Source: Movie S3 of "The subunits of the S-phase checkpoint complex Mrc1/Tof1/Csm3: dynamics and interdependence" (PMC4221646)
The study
The authors use GFP-tagged proteins in budding yeast (Saccharomyces cerevisiae) to study where S-phase checkpoint proteins are in the cell, when they bind chromatin, and how cells behave during long exposure to hydroxyurea, a drug that limits nucleotide supply. Rad53 is the effector kinase of this checkpoint.

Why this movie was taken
It is the recording of the RAD53-GFP strain through the cell cycle; the caption mentions no drug, and a separate movie shows the same strain in 100 mM hydroxyurea. Live cells (BY4741 background) were held on poly-L-lysine-coated glass in minimal medium at 25°C. Green is Rad53 fused to GFP; there is no separate DNA or membrane marker. Single panel. Spinning disc confocal, 100x objective; each frame is a maximum projection of 11 planes 0.5 µm apart, one every 5 min. The printed clock runs from 0 to 240 min. No scale bar is given.

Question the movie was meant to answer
Where is the Rad53-GFP signal in single cells over time, does it change, and how long does a cell cycle take?

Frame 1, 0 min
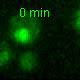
Rad53 is the effector kinase of the budding yeast S-phase checkpoint. From other work, stalled forks expose single-stranded DNA, which recruits Mec1. The fork-travelling Mrc1/Tof1/Csm3 complex, chiefly through Mrc1, then helps Mec1 phosphorylate Rad53. Active Rad53 stabilises forks, holds back late origins and mitosis, and raises nucleotide supply through Dun1. With no drug mentioned, this recording should show Rad53's baseline behaviour: whether its location or amount changes as a cell buds, replicates and divides, and how long that cycle takes. Rad53-GFP reports where the protein is and how much is there, not whether it is phosphorylated.

At the start, one cell holds most of its Rad53-GFP in a single compact, rounded body, with a much fainter haze through the surrounding cytoplasm. This is probably the nucleus, as expected for a nuclear kinase, although no DNA marker confirms it. It sits toward one side of the cell, and its single mass suggests the nucleus has not divided. The dimmer rounded body just beyond that side could be a bud or a separate neighbour; without a membrane marker I cannot tell, so the cell-cycle stage stays open. Its weaker, more even signal, like that in cells at the field edge, may mean less Rad53 or a nucleus out of focal range.

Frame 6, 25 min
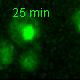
Rad53 stays concentrated in one undivided, probably nuclear, body that makes a small move inside the cell. It holds the side nearest the dimmer neighbours for about 10 min, shifts noticeably by 15 min, and by 25 min lies nearer another flank, having moved about half its own width. The cytoplasmic haze and the neighbouring cells stay in place, so the nucleus probably moved within the cell, although some cell rotation is possible.

In budding yeast, astral microtubules guided by Kar9 and myosin pull the nucleus toward the bud site before anaphase, which could explain this shift. A very faint haze just beyond the nucleus's new position might be a small bud, but it is too close to background to call. Wandering of an interphase nucleus would look similar, and the small distance makes it hard to exclude.

The body changes shape slightly but never splits, so I see no nuclear division. It looks somewhat brighter from 15 min, but its core is near saturation, so Rad53 accumulation is not established. The dim body below barely changes, leaving its identity open.

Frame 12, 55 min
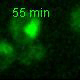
A bud is probably growing beside the bright cell. The trace of haze noted at 25 min becomes a distinct faint body by about 35 min and enlarges steadily, so that by 50-55 min its signal overtakes that of the dim lower cell. In other work, bud emergence roughly accompanies S-phase entry, as Cdc42-polarised actin directs secretion to one site. Which cell owns it is not settled by position, because it appears about equally far from the edges of both. The lower body is much smaller than the bright cell, and it fades while the new body keeps gaining signal, so the bright cell is the likelier mother. Its nucleus does not yet move toward the new body.

Rad53 stays in a single, probably nuclear, mass in the bright cell, so no division is visible in 55 min. Its outline changes from frame to frame, and by 55 min it has a dimmer extension away from the new body, which is not yet evidence of anaphase. The lower cell loses more than half of its signal between 35 and 55 min, including its compact centre. The nearby edge cell does not fade, so bleaching is unlikely; sinking out of the imaged depth fits better, and Rad53 loss is not established.

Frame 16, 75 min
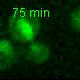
The bright cell has probably reached the start of anaphase. Its Rad53-filled nucleus edges slightly toward the growing bud from 60 to 70 min, then by 75 min stretches into an elongated body with one end at the bud's near edge. Budding yeast divides its nucleus with the envelope intact, so a lengthening spindle would pull the nucleus out along the mother-bud axis and carry nuclear Rad53 with it. A small patch of stronger signal just inside the bud could be the nucleus's leading tip crossing the neck, but two separate masses are not yet clear, and a nucleus turning or deforming before anaphase could look similar.

This alignment strengthens the case for the bright cell as mother. The dim lower body fades nearly to background by 75 min while the bud stays, so the two were separate and the lower cell has probably left the imaged depth or come off the glass. The bud has grown rounder and brighter, placing this stage roughly 40-50 min after its first trace. The nuclear core looks less saturated at 75 min, probably because Rad53 is spread along a longer nucleus; loss of protein is not established.

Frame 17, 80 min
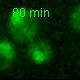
The cell has divided its nucleus: within 5 minutes the single elongated Rad53-GFP body has become two compact masses, one at the far end of the mother and one deep in the bud. This is late anaphase. From other work, APC-Cdc20 triggers securin destruction, separase cuts cohesin, and the elongating spindle, helped by dynein pulling at the cortex, drives the chromosome sets to opposite ends. Nuclear Rad53 has gone with both, so each daughter nucleus probably inherits a share rather than making its own anew.

The two masses confirm the bright cell as mother of this bud and support calling the body a nucleus. Division falls about 45-55 min after the bud's first trace. Each mass is dimmer than the parent nucleus, as expected from sharing, though the clock overlaps the mother's. Faint signal left mid-mother could be cytoplasmic Rad53 or a remnant of the stretched nucleus. Cytokinesis cannot be judged without a membrane marker.

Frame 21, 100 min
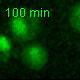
The two daughter nuclei are probably leaving mitosis, because they abandon the far poles and move back toward each other. Through 90 min the bud's Rad53-filled nucleus stays deep in the bud, but by 95 min it is more central and by 100 min lies on the mother's side. The mother's nucleus flattens along the cell flank at 90-95 min, then rounds up and moves inward by 100 min. In other work, mitotic exit through Cdc14 lowers Cdk activity and dismantles the spindle, so the nuclei are no longer held apart. That fits here, although the spindle is unseen. A vacuole, perhaps the darker area in the mother, might have flattened her nucleus.

Rad53 stays concentrated in both nuclei, so division does not visibly disperse it. Both look softer and dimmer by 100 min, especially the bud's, but nuclear spreading or focal drift could explain this. Completed cytokinesis and a new bud are not established.

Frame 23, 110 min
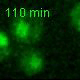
The mother and daughter are probably coming apart as separate cells. The whole daughter, haze and nucleus together, shifts away from the mother by roughly a quarter of its own width, and the dark gap between them widens by 110 min, about 30 min after nuclear division. In other work, daughter-specific Ace2 drives the chitinase and glucanases that digest the septum, freeing the daughter. Field drift is unlikely, since the cell at the near edge moves the opposite way, but the daughter pivoting while still attached would look similar.

The two nuclei now move independently. The mother's swings to her far flank at 105 min and returns by 110 min, whereas the daughter's leaves the mother-facing side and settles near another flank, as expected once no spindle links them.

Rad53 remains nuclear in both cells. The daughter's nucleus, diffuse at 100-105 min, looks compact again by 110 min, so its earlier softening was probably focus or shape rather than Rad53 leaving. No new bud is clear.

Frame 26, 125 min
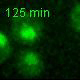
Mother and daughter are probably in G1 of a new cycle, with each nucleus moving back toward the side where they divided. The mother's nucleus leaves her far flank and advances steadily inward from 110 to 125 min; the daughter's reaches her mother-facing side by 120 min and stays there. Haploid yeast like this strain usually bud again beside the last division site, so the nuclei may be orienting to it, but no bud is visible, and wandering or cell rotation could look similar. The fainter lobe beside the mother's nucleus now reads as cytoplasm surrounding it, not a bud.

The mother's nuclear Rad53 signal rises by about a quarter over this interval while the daughter's hardly changes, so illumination is an unlikely cause. The bright edge cell cannot test this, being too close to the display ceiling to show a rise. New synthesis and import after division would fit, but so would a more compact nucleus or better focus. The dark gap between the cells narrows again after 110 min, so cell separation remains unproven.

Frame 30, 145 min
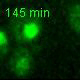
The mother has probably gathered more Rad53 in her nucleus since dividing. The bright mass becomes broader and evenly intense, and stays so through 145 min, while the daughter's shows no matching gain, so a field-wide illumination change is unlikely. Synthesis and import before or during a new S phase could explain it, though better focus or less nuclear flattening could too, and saturation hides the amount. Haze in the mother's cytoplasm fluctuates without falling steadily, so import that empties the cytoplasm is not shown.

The daughter's nucleus holds the mother-facing side to 135 min, then lies at the opposite side by 140 min, with faint cytoplasm where it had been. Her outline also shifts sideways, so she may have rolled, as a loosely attached or separated cell could. This weakens my suggestion that her nucleus was orienting to a bud site.

From 140 min, very faint haze beside the mother, near the old division site, might be a new bud pushing the daughter aside, but it is barely above background.

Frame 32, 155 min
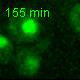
The mother is probably growing a second bud. The faint haze beside her, near the old division site, has become a small rounded patch by 155 min, clearer than at 145 min. In other work, Cln-Cdk1 activity triggers both budding and S-phase entry, so she may be starting replication, though nothing here marks DNA synthesis. If the bud is hers, its first trace at about 140 min comes roughly 105-110 min after the previous one, a first estimate of her cycle length. The daughter lies close enough to be the owner instead.

Rad53 stays concentrated in the mother's single nucleus, with no visible redistribution as the patch grows. By 155 min her nucleus lies farther from the patch, so it is not yet being drawn toward a bud neck.

The daughter moves sideways toward the patch's side as the edge cell advances into view, perhaps through crowding. That weakens my suggestion that the new bud was pushing her aside.

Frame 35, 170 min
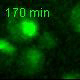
The second bud is growing steadily, so its parent is now well past bud emergence, as expected during S phase or G2. The patch seen at 155 min enlarges outward into a distinct rounded bud by 170 min and gains a weak haze, consistent with cytoplasm containing a little Rad53 but no nucleus.

The mother's Rad53 stays in one compact, near-saturated nucleus that edges only slightly toward the bud, so growth brings no visible export or dispersal. The daughter's nucleus jumps between 165 and 170 min to the side facing mother and bud, becoming softer and elongated. It could be approaching a bud neck of its own, so ownership remains open, though the mother is still likelier given the usual G1 delay in daughters.

The edge cell's nucleus broadens, then stretches into a tapered streak by 170 min. This may be early anaphase, but a nucleus deformed against a vacuole is equally plausible, because much of that cell is out of view.

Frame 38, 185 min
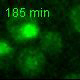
The second bud's parent is probably nearing mitosis, as the bud keeps enlarging into a broad, rounded body by 185 min, still with no Rad53-filled nucleus. It is now about 45 min past its first trace, roughly the age at which the previous bud received its nucleus. The mother's nucleus stays single and bright and edges toward her bud-facing side by 185 min, which suits positioning near the neck before anaphase, but the shift is small. The daughter's nucleus, by contrast, retreats from that side after 180 min to a more central position and becomes diffuse, which weakens her claim to the bud.

The edge cell's nucleus goes from a streak to one compact, round mass by 175 min, then dims and drifts back toward the field edge by 185 min. This repeats the pattern of stretching, compaction and return seen in the mother's division, making anaphase likelier, but any sister nucleus would lie out of view, and a nucleus released from deformation would also round up.

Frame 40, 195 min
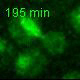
The mother is probably entering her second anaphase, drawing her undivided nucleus toward the new bud. Her Rad53-filled nucleus becomes wedge-shaped at 190 min, then by 195 min stretches along the mother-bud axis and tapers to a thin tip touching the bud's near edge. An elongating spindle, with dynein pulling on astral microtubules, would thread the intact nucleus into the narrow neck this way. Nuclear deformation before anaphase remains possible, since the bud still holds only cytoplasmic haze.

This tip makes the mother very likely the bud's parent. Her nucleus reached a similar stage at 75 min, so her cycle takes about 120 min, a firmer estimate than the 105-110 min from faint bud traces. Rad53 stays concentrated in the nucleus as it stretches, with no visible dispersal.

The daughter's nucleus looks compact again from 190 min and moves to a flank away from the bud by 195 min, so its diffuseness at 185 min was probably focus or shape, not Rad53 loss.

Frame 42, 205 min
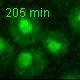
The mother has divided her nucleus again, confirming that the bud is hers and that her 195 min stretching was anaphase. By 200 min a second Rad53-filled mass lies inside the bud, its tapered end still pointing back at the neck while the mother's mass points toward it. By 205 min both are rounder and farther apart, the mother's at her far side and the bud's deeper in, as expected if a still-elongating spindle separates the chromosome sets.

The first division showed two masses at 80 min and this one by 200 min, but the first pair was already farther apart when first seen than this pair is at 205 min. Her cycle therefore takes about 120 min from stretch to stretch, and somewhat longer if wide separation is the landmark. Rad53 again travels with the nuclei, with no visible burst into the cytoplasm. The bud's mass is dimmer than the mother's, probably because its nucleus is smaller, though focus could contribute.

The first daughter's nucleus is single and compact, without a clear bud about 125 min after her birth division. She now looks nearly as wide as her mother, up from about four-fifths, so smallness alone would not easily explain the delay. Daughters also need a larger size than mothers to pass Start, because of Ace2 and Ash1 (PMC2756959), and a bud above or below her could be hidden.

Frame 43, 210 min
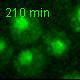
The mother and her second bud are probably still in late anaphase, with their nuclei being driven to opposite ends. The mother's Rad53-filled nucleus shifts farther into the side away from the bud, while the bud's nucleus moves deeper, widening the gap by roughly a quarter in 5 min. The cytoplasmic haze of the mother does not move with her nucleus, so this is probably nuclear movement within the cell rather than the whole cell drifting. Continued spindle elongation, with dynein pulling astral microtubules at the cortex, would explain it, though the spindle is unseen.

The timing differs from the first division. There the nuclei were this far apart at 80 min, 5 min after stretching, and were drawing together again by 90 min; here the same gap comes 15 min after stretching and is still widening. The second spindle may be elongating more slowly, or the two anaphases may have been caught at different moments between frames or seen at different tilts. The bud's nucleus is now rounder and has lost its irregular outline. Rad53 remains concentrated in both nuclei.

The first daughter's nucleus shifts slightly but stays single, with no clear bud.

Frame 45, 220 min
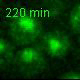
The mother and her second bud are probably leaving mitosis, because their nuclei reach opposite ends and then move back toward each other. At 215 min the separation peaks, with the mother's Rad53-filled nucleus against her far flank and the bud's deep at its far end. By 220 min the gap has shrunk by about a quarter, as the mother's nucleus slides inward and the bud's crosses to the mother-facing side. The surrounding haze moves much less, so most of this is movement within the cells. Spindle disassembly at mitotic exit would allow it.

The order repeats the first division, but the schedule does not clearly do so. The first pair was farthest apart about 10 min after the nucleus stretched and then closed over some 15 min; this pair peaks about 20 min after stretching and closes as far within one frame. A longer late anaphase would fit, as would cell tilt or sampling every 5 min.

Rad53 stays nuclear in both. The bud's nucleus, dimmer at 205 min, now approaches its mother's in brightness; import could contribute, as could compaction or better focus. The first daughter's nucleus looks softer at 220 min but remains single, with no clear bud. Cytokinesis is still unproven.

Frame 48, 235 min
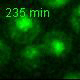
The mother and her second daughter have probably entered the next G1, and their nuclei now wander within cells that hardly move. The two nuclei come slightly closer by 225 min, then spread by 235 min as the new daughter's leaves her mother-facing side and the mother's shifts toward her own far flank. Because the surrounding haze stays in place, this is not a second pole-directed separation and fits nuclei freed from a shared spindle. The darker gap between the cells is clearer at 235 min, but cytokinesis and septum digestion remain unproven. Both keep Rad53 strongly nuclear, with no visible dispersal after mitosis.

The first daughter's nuclear signal fades steadily to 230 min, then reappears partly, patchy and displaced, at 235 min. Field-wide bleaching is unlikely because the mother and second daughter stay bright. The first daughter's cytoplasm also dims rather than gaining signal and her outline shrinks by 235 min, so Rad53 is not moving out of her nucleus; the whole cell is probably tilting or sinking out of the imaged depth. A new cell with nuclear Rad53 arrives at the field edge beyond the mother at 225 min, so cells are shifting on the glass. A faint strand between the first and second daughters is too weak to call a bud.

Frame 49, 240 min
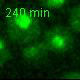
The mother and her second daughter still look like post-mitotic cells with nuclei that keep Rad53, and the recording ends before either shows a clear new bud. The daughter's Rad53-filled nucleus becomes rounder and shifts by about half its width, but her haze shifts almost as far, so this is mostly the cell moving or rolling. The mother's nucleus stays against her far flank in a cell that does not move.

The first daughter weakens again, in cytoplasm and nucleus alike, yet a faint compact patch still stands out from her haze. Her ratio of nuclear to cytoplasmic signal has not fallen, so she is probably leaving the imaged depth rather than exporting Rad53. The faint strand between her and the second daughter persists and is slightly stronger; overlap of tilted cells, or a bud seen obliquely, could produce it, and the frames cannot decide.

Over 240 min, the mother divided her nucleus twice, about 120-130 min apart. In her lineage, Rad53 stayed mostly nuclear through budding and division, with no visible periodic loss or relocation. Without drug, checkpoint control probably depends on Rad53's phosphorylation more than its location, but GFP cannot report that.

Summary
Rad53 is the effector kinase of the S-phase checkpoint. In other work, Mec1 phosphorylates it with help from Mrc1 when forks stall. Here, with no drug mentioned, the mother cell keeps most of her Rad53-GFP in one compact body, with a faint cytoplasmic haze. That body divides along the mother-bud axis, so it is very likely the nucleus.

A bud's first trace appears by about 25-35 min, while a small dim neighbour fades out of view by 75 min. The nucleus stretches toward the bud at 75 min and is two masses by 80 min, so both cells receive nuclear Rad53. The two nuclei are farthest apart at 85 min and move back toward each other by 100 min, probably as the spindle disassembles at mitotic exit. The mother's nuclear signal then strengthens. A second bud is traceable from about 140 min and clearer by 155 min; her nucleus stretches again at 195 min, is divided by 200 min, and the pair separates until 215 min and converges by 220 min. By 240 min neither cell shows a clear new bud. The first daughter stays single and fades as a whole cell near the end.

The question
Partly answered. Rad53-GFP stays mainly in the nucleus, with weak cytoplasmic signal, before budding (0 min), during bud growth (155 min), through both divisions (80 and 205 min) and afterward (240 min). I see no cyclic export or disappearance in the mother. Her nuclear signal is weaker just after the first division and stronger later, but saturation, focus and nuclear shape prevent reading this as a change in amount. The first daughter's late fading affects nucleus and cytoplasm together, so it fits a cell leaving the imaged depth better than Rad53 export. In the companion recording of the same strain in hydroxyurea, Rad53 also looks mainly nuclear, so location alone does not separate the two conditions.

Nuclear stretching at 75 and 195 min gives a cycle of about 120 min, and the widest separations at 85 and 215 min give about 130 min, for one mother only. Without DNA or replication markers, S phase and chromatin binding cannot be assigned.

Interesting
1. The mother's nuclear Rad53 signal recovers after the first division (80 versus 155 min) and is strong again by 240 min. Synthesis and import could restore what was shared; compaction or focus could mimic this. Confidence is low to moderate. Test with summed, unsaturated stacks, a nuclear marker and photoconvertible Rad53.

2. The first daughter shows no clear bud by 240 min, about 160 min after nuclear division, longer than her mother's whole cycle. She grows from about four-fifths of her mother's width to nearly the same width by about 200 min, so small size alone is a weak explanation. Ace2 and Ash1 raise the size daughters need for Start (PMC2756959), imaging stress could slow her, or a bud could lie out of depth. Confidence is moderate for the delay to about 215 min, low afterward and for its cause. Test with bud-neck and Whi5 markers, cell volume, *ace2* or *ash1* mutants, and lower light.

3. Both nuclear pairs separate and then converge, but not on the same schedule: the widest gap comes about 10 min after stretching in the first division and about 20 min in the second. Anaphase length may vary between cycles of one cell, though tilt and 5 min sampling could produce part of this. Confidence is moderate for the movement, low for the difference, with two events. Test with labelled tubulin, faster imaging and more cells, and with a *cdc15* temperature-sensitive block, which should delay convergence if mitotic exit controls it.

